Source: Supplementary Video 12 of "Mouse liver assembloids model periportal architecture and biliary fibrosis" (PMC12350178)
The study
The authors combine adult mouse hepatocyte organoids with cholangiocytes (bile duct cells) and portal mesenchymal cells into three-dimensional assembloids, and compare their structure and function with the periportal region of the liver.

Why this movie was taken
It is a live test of bile acid handling. One assembloid is filmed in a single panel, apparently by light-sheet microscopy in Matrigel at 37 °C. CLF (cholyl-L-lysyl-fluorescein), a fluorescent bile acid analogue, is shown in pseudo-colour: dark blue is low, then cyan, yellow and red, with white highest. The methods say CLF (10 µg/ml) was added one frame after imaging began. Magenta is membrane-tdTomato, marking cholangiocytes; hepatocytes and mesenchyme have no separate colour. The cell ratio is not stated for this clip. The printed clock runs from 0 to 1008 min; the frame interval is not stated. The bar in the frames reads 50 µm (the caption says 100 µm).

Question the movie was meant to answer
Where is the CLF signal in the assembloid, including relative to the magenta cholangiocytes, and does its distribution or intensity change over time?

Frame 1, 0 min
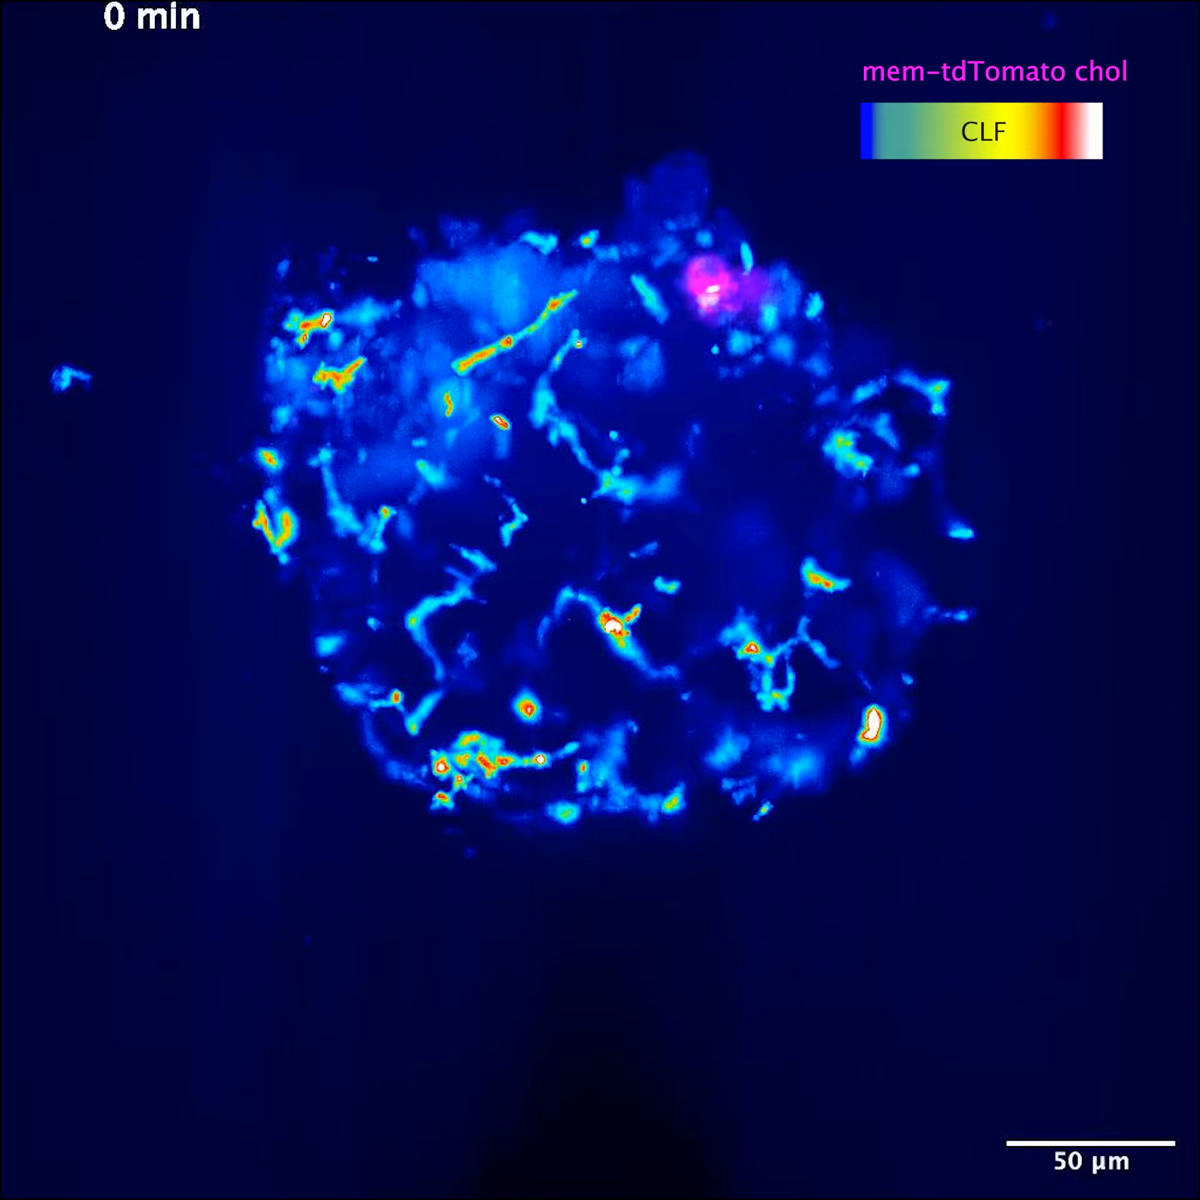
Hepatocytes make up most of this assembloid, which is roughly 200 µm across, and their normal task is to move bile acids in one direction. In liver, basolateral carriers (NTCP, OATPs) take them up from the blood side, and apical pumps (BSEP, MRP2) export them into bile canaliculi, sealed channels between neighbouring hepatocytes that drain into cholangiocyte-lined ducts. CLF can follow much of this route, so the experiment asks whether hepatocytes concentrate it in canaliculi and whether it then reaches the cholangiocytes.

At clock zero the hepatocytes already appear polarised. CLF-channel signal lies in thin, bent and branching tracks a few micrometres wide, as expected of canaliculi, while most of the surrounding cell territory is dark. The tracks form separate segments in this view, and a few hot spots are probably dilated or pooled lumens. A hazier patch near one edge could be CLF inside hepatocytes or out-of-focus signal. Membrane-tdTomato marks only a small cholangiocyte cluster at the periphery; a bright spot overlaps it, but no continuous track visibly joins it to the canaliculi.

CLF was reportedly added after the first frame, yet the tracks are already bright. The study's other CLF films start almost dark and fill over tens of minutes, so these hepatocytes had probably been loading before clock zero. Autofluorescence is a less likely explanation, although display settings may differ. Initial uptake is therefore not in view.

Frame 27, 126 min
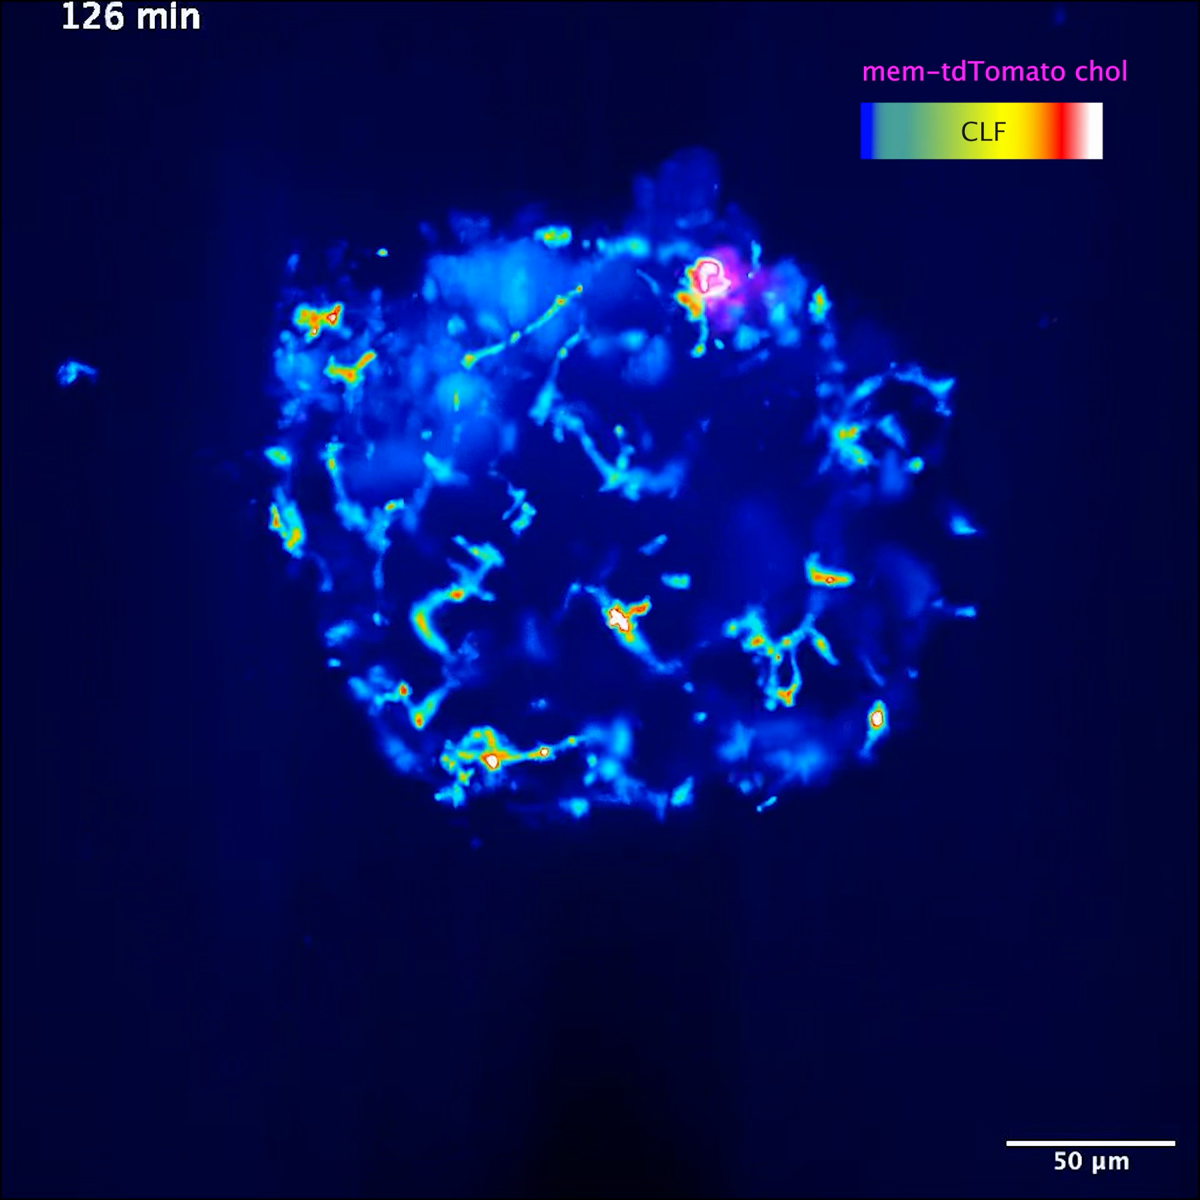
CLF is now accumulating at the cholangiocyte cluster, the first sign in this movie that bile acid analogue may be reaching duct cells. A new patch appears there at about 49 min, beside the small starting spot, and by 126 min it is a saturated, curved pool overlapping membrane-tdTomato. On the hepatocyte side a faint stub of canaliculus appears at nearly the same time, lengthens from about 90 min and abuts the pool by 112–126 min. A canaliculus draining into a cholangiocyte-lined lumen would explain this. However, the pool brightens before most of the branch, so CLF backing up from a blocked lumen would also fit, as would uptake by cholangiocytes or overlap in depth.

The hepatocytes' canaliculi keep their layout but fill and empty separately. The lower peripheral network brightens until about 77 min, then loses much of its signal by 126 min. An isolated hot spot above it empties within the first 7–14 min, partly reloads by 119 and is gone again at 126. A hot edge segment fades by about 77 min and the long straight canaliculus dims overall. Hepatocyte secretion, canalicular contraction and local release could each contribute, and nothing links these distant losses to the cholangiocyte gain. These shifts argue for mobile CLF over autofluorescence, and the lack of an overall early rise suggests loading preceded clock zero.

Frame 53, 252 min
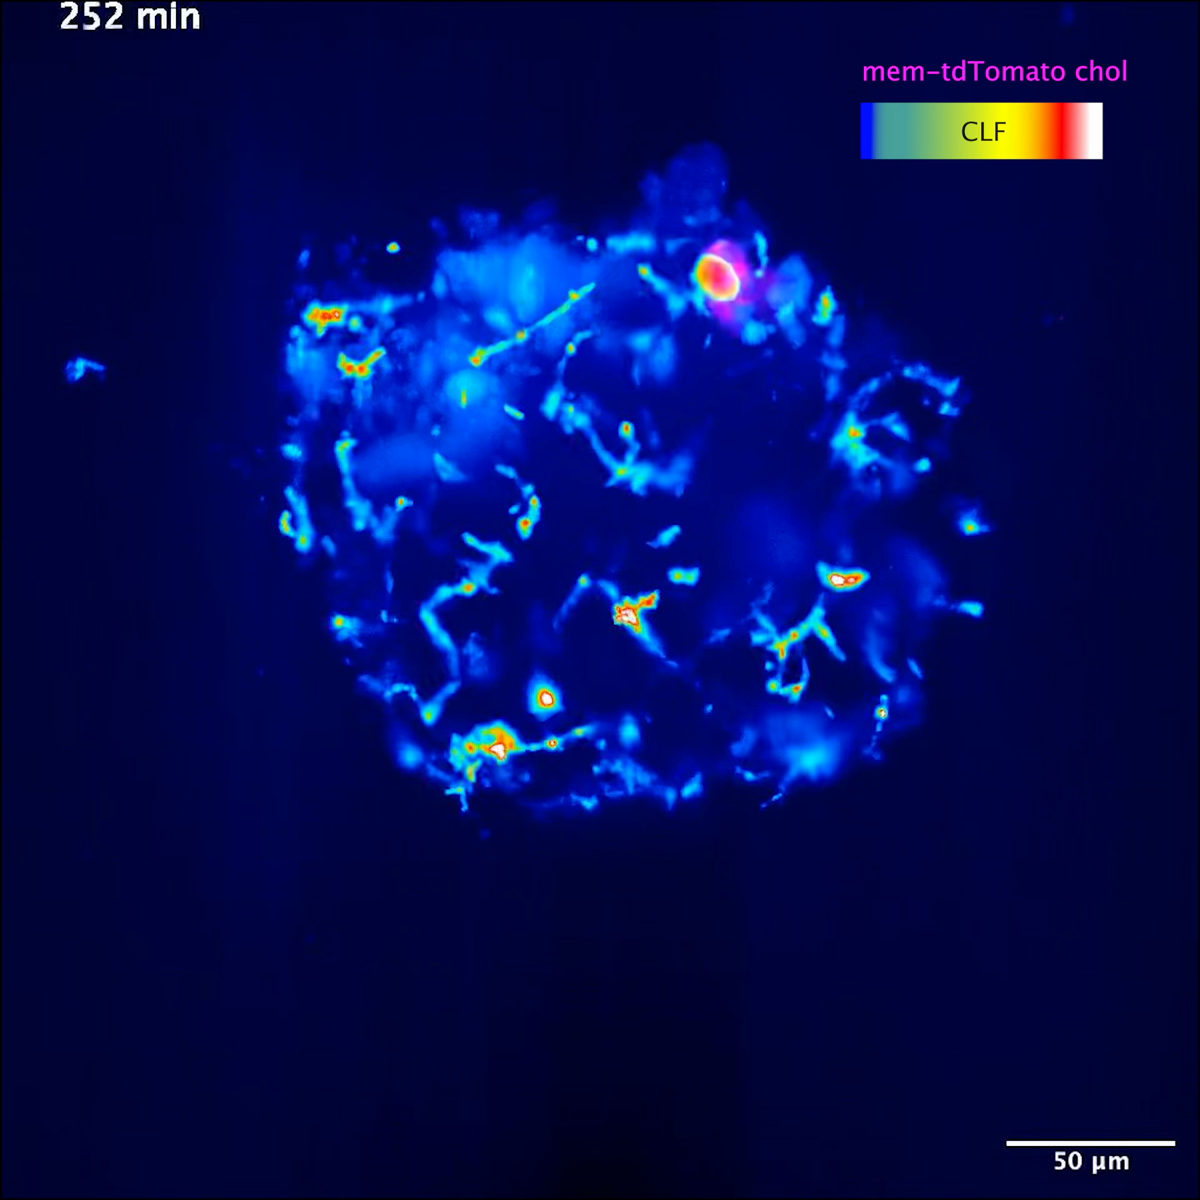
The cholangiocyte cluster shows the closest match yet to delivery from a canaliculus. The hepatocyte-side branch stays bright to 189 min, then loses about four-fifths of its CLF by 196 min. In that same 7-min step the pool rises by about a fifth and its saturated area grows roughly fourfold. Signal in the rest of the tissue rises by about a tenth, so part of the gain may be optical, but the branch goes the opposite way. A canaliculus discharging into a cholangiocyte lumen would explain this timing; no flow is visible, and the branch could instead have pinched off or left the plane. Its stump by the pool fades by about 231 min.

The CLF then rounds into a smooth oval about 12–16 µm long, bordered by membrane-tdTomato, as expected of a small swollen lumen. It is near saturation at 196–217 min but dimmer by 252, so accumulation is not steady. Dilution by fluid secretion, leakage or tilt could explain this, and a CLF-loaded cell of similar size remains possible.

Among the hepatocytes, the spot above the lower network reloads, mostly after 168 min, and is saturated at 252. Its return at one site suggests a canaliculus, though a damaged cell could also take up CLF. A short canaliculus on the opposite side also fills, while a long bent one thins and dims. CLF thus keeps redistributing locally within a largely stable network.

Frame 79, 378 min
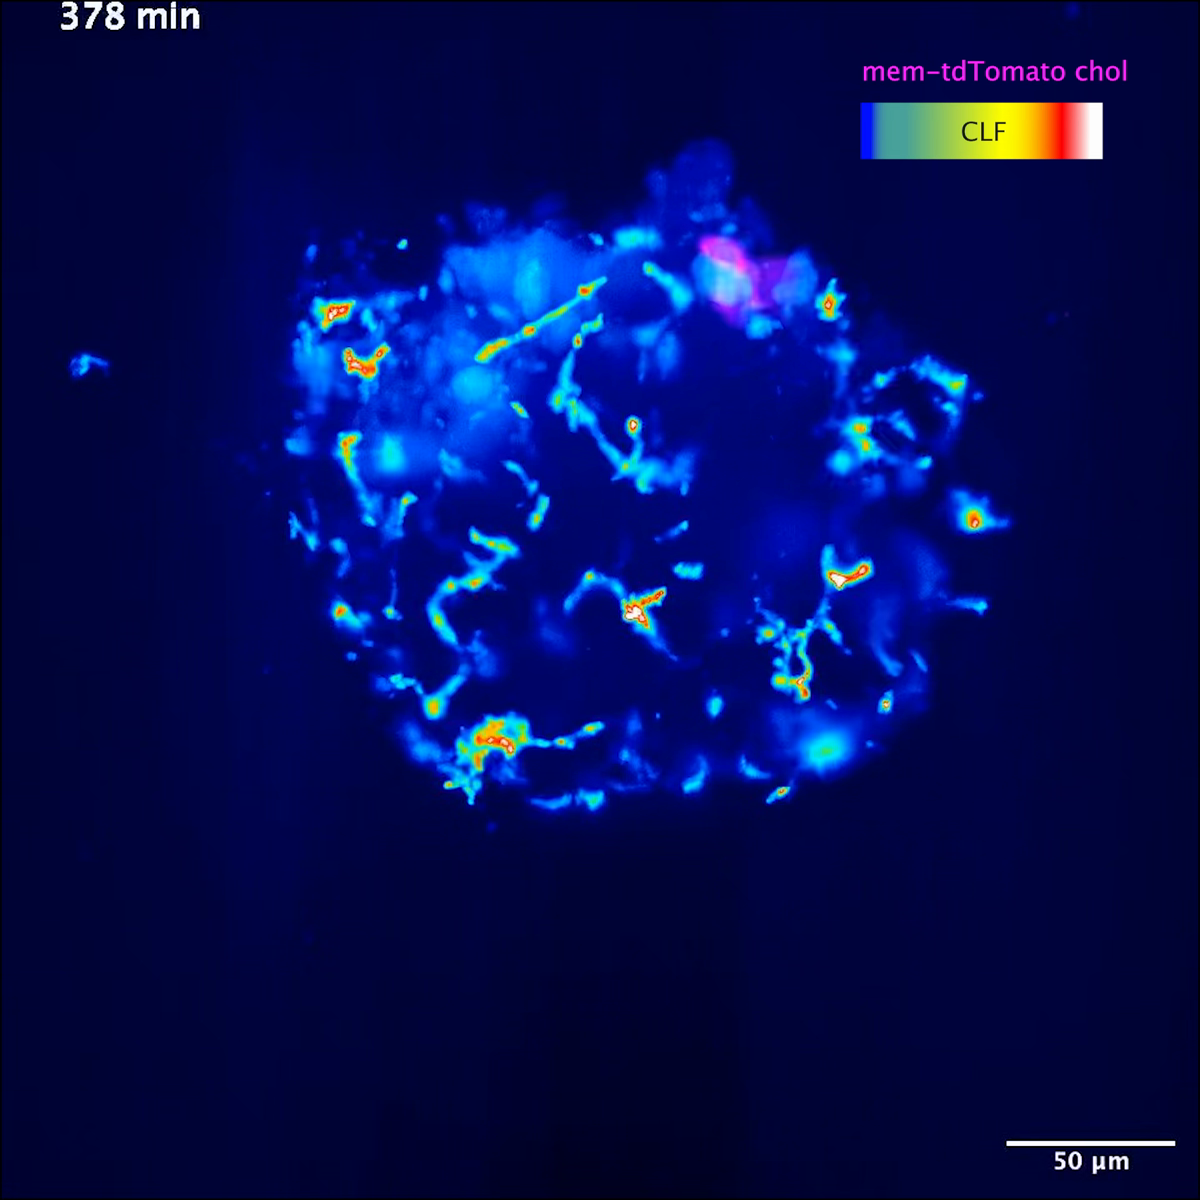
The cholangiocyte cluster loses most of its CLF while hepatocytes keep loading several canaliculi. The enclosed pool dims slowly to about 343 min, then loses over half its signal by 371 min, leaving a pale remnant at 378. The remnant keeps nearly the size and outline of the full oval, which suggests that the presumed lumen lost or diluted its dye rather than being squeezed shut. Leakage, tilt or release from a loaded cell would look similar; export across the cholangiocytes could contribute to the slow phase. Membrane-tdTomato persists but rearranges, so the cluster remains in view. No released plume or outlet is visible. Bleaching alone is unlikely, because nearby canaliculi brighten.

Among the hepatocytes, the isolated spot above the lower network elongates by 336 min, weakens by 357 and disappears between 371 and 378 min. It may have discharged into that network, though no connection proves it and the network barely changes in that step. Meanwhile the long straight canaliculus, which had faded earlier, refills and looks wider, and an outlying edge spot brightens mainly after 336 min. Continued secretion into a mostly stable network fits this, with local stores of CLF that can empty.

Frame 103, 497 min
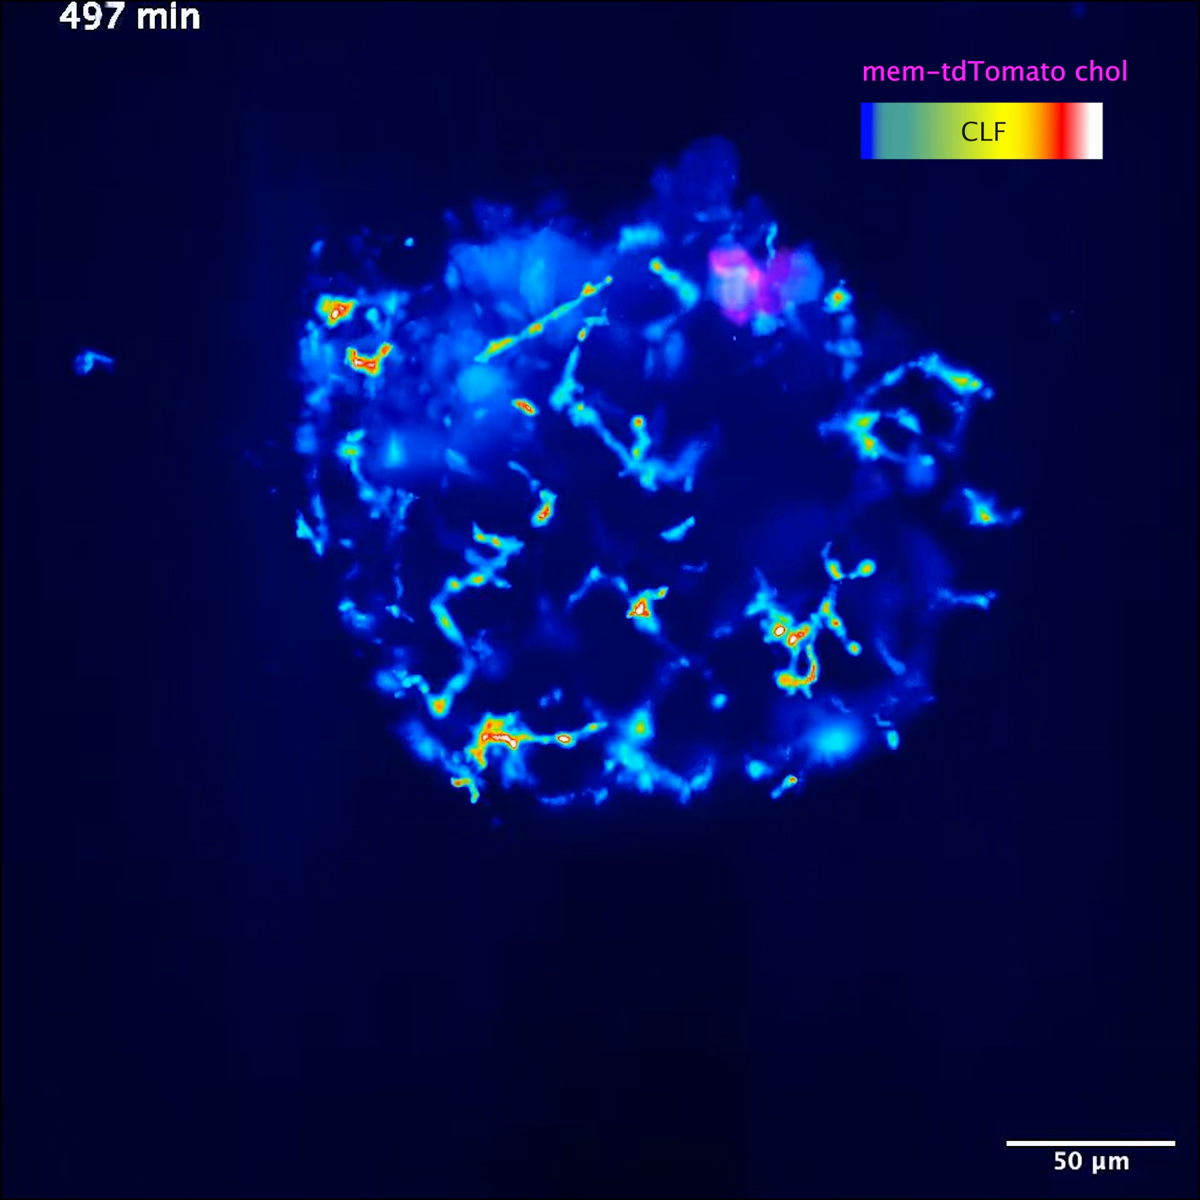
Hepatocytes appear to be filling and emptying a local canalicular store repeatedly. The isolated spot above the lower network, gone at 378 min, returns by 399, saturates at 420, fades by 441, refills by 476 and is gone again at 497. Its repeated return near the same place weakens the damaged-cell reading and favours a canaliculus loaded by secretion, then emptied by contraction or brief leakage. Movement in depth is less likely because neighbouring tracks stay put. The lower network shows no clear gain at either loss, so the suggested discharge into it remains unsupported.

Elsewhere, a hot V-shaped canaliculus dims sharply by 399 min, whereas the branched network beside it brightens mainly after 441 and gains saturated foci by 497. That delay argues against simple transfer. Canaliculi along the lower margin also fill into a more continuous arc.

The cholangiocytes hold no bright CLF pool in this interval. The pale remnant is lost by about 441 min, and only a faint oval overlaps membrane-tdTomato again at 490–497. Continued hepatocyte loading therefore does not keep their presumed lumen full, and a reload may only just be starting.

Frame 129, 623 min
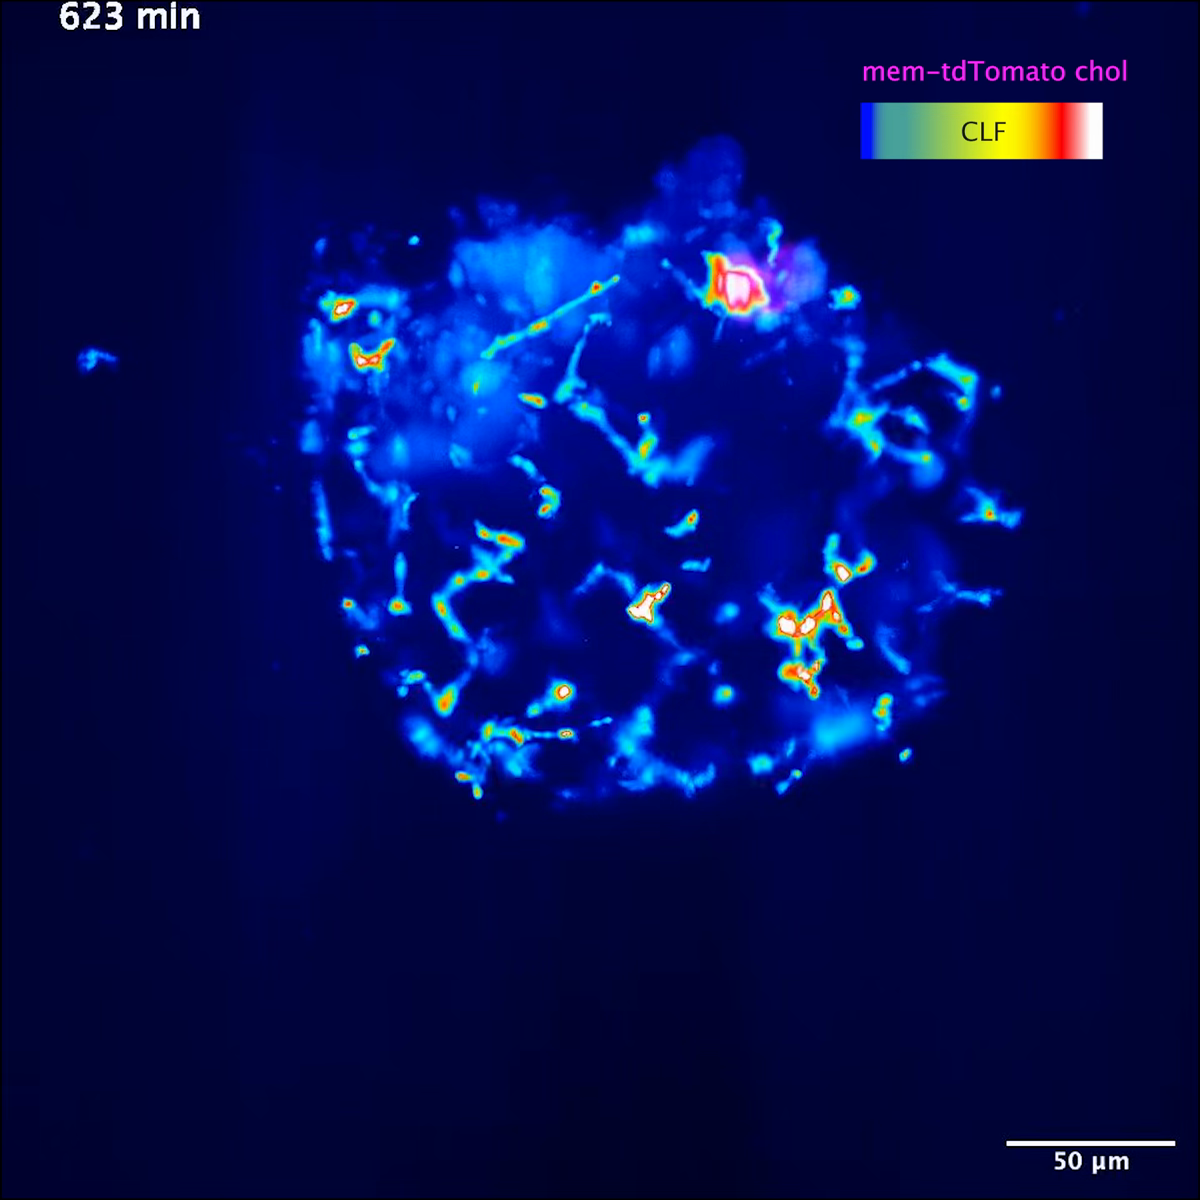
The cholangiocyte cluster takes on a second CLF load. The faint oval brightens evenly from about 504 min over a cell-sized area overlapping membrane-tdTomato, is near saturation by 581 and stays high to 623. Reloading at the same site favours a reusable compartment, probably a lumen fed by hepatocyte secretion. The pool is now angular rather than oval, so uptake into a cholangiocyte remains possible. A short canaliculus on the hepatocyte side thins and dims by the end, which is consistent with drainage, but no flow is visible.

Hepatocytes show the clearest local cycle yet: the branched network dims from about 525 min to a low at 567, partly refills by 581 and is saturated by 602–623. Contraction or brief leakage followed by renewed secretion would explain this. An edge spot brightens during the emptying, but no connection shows transfer. A round CLF body about 5 µm wide also grows just outside the tissue margin from 546 min, peaks near 609 and is nearly gone by 623; it may be a bleb, a shed cell fragment or leaked dye. The lower network peaks near 546 and has emptied by 567, mostly within the last 7 min, while the recurring spot above it refills and persists, so the two empty independently.

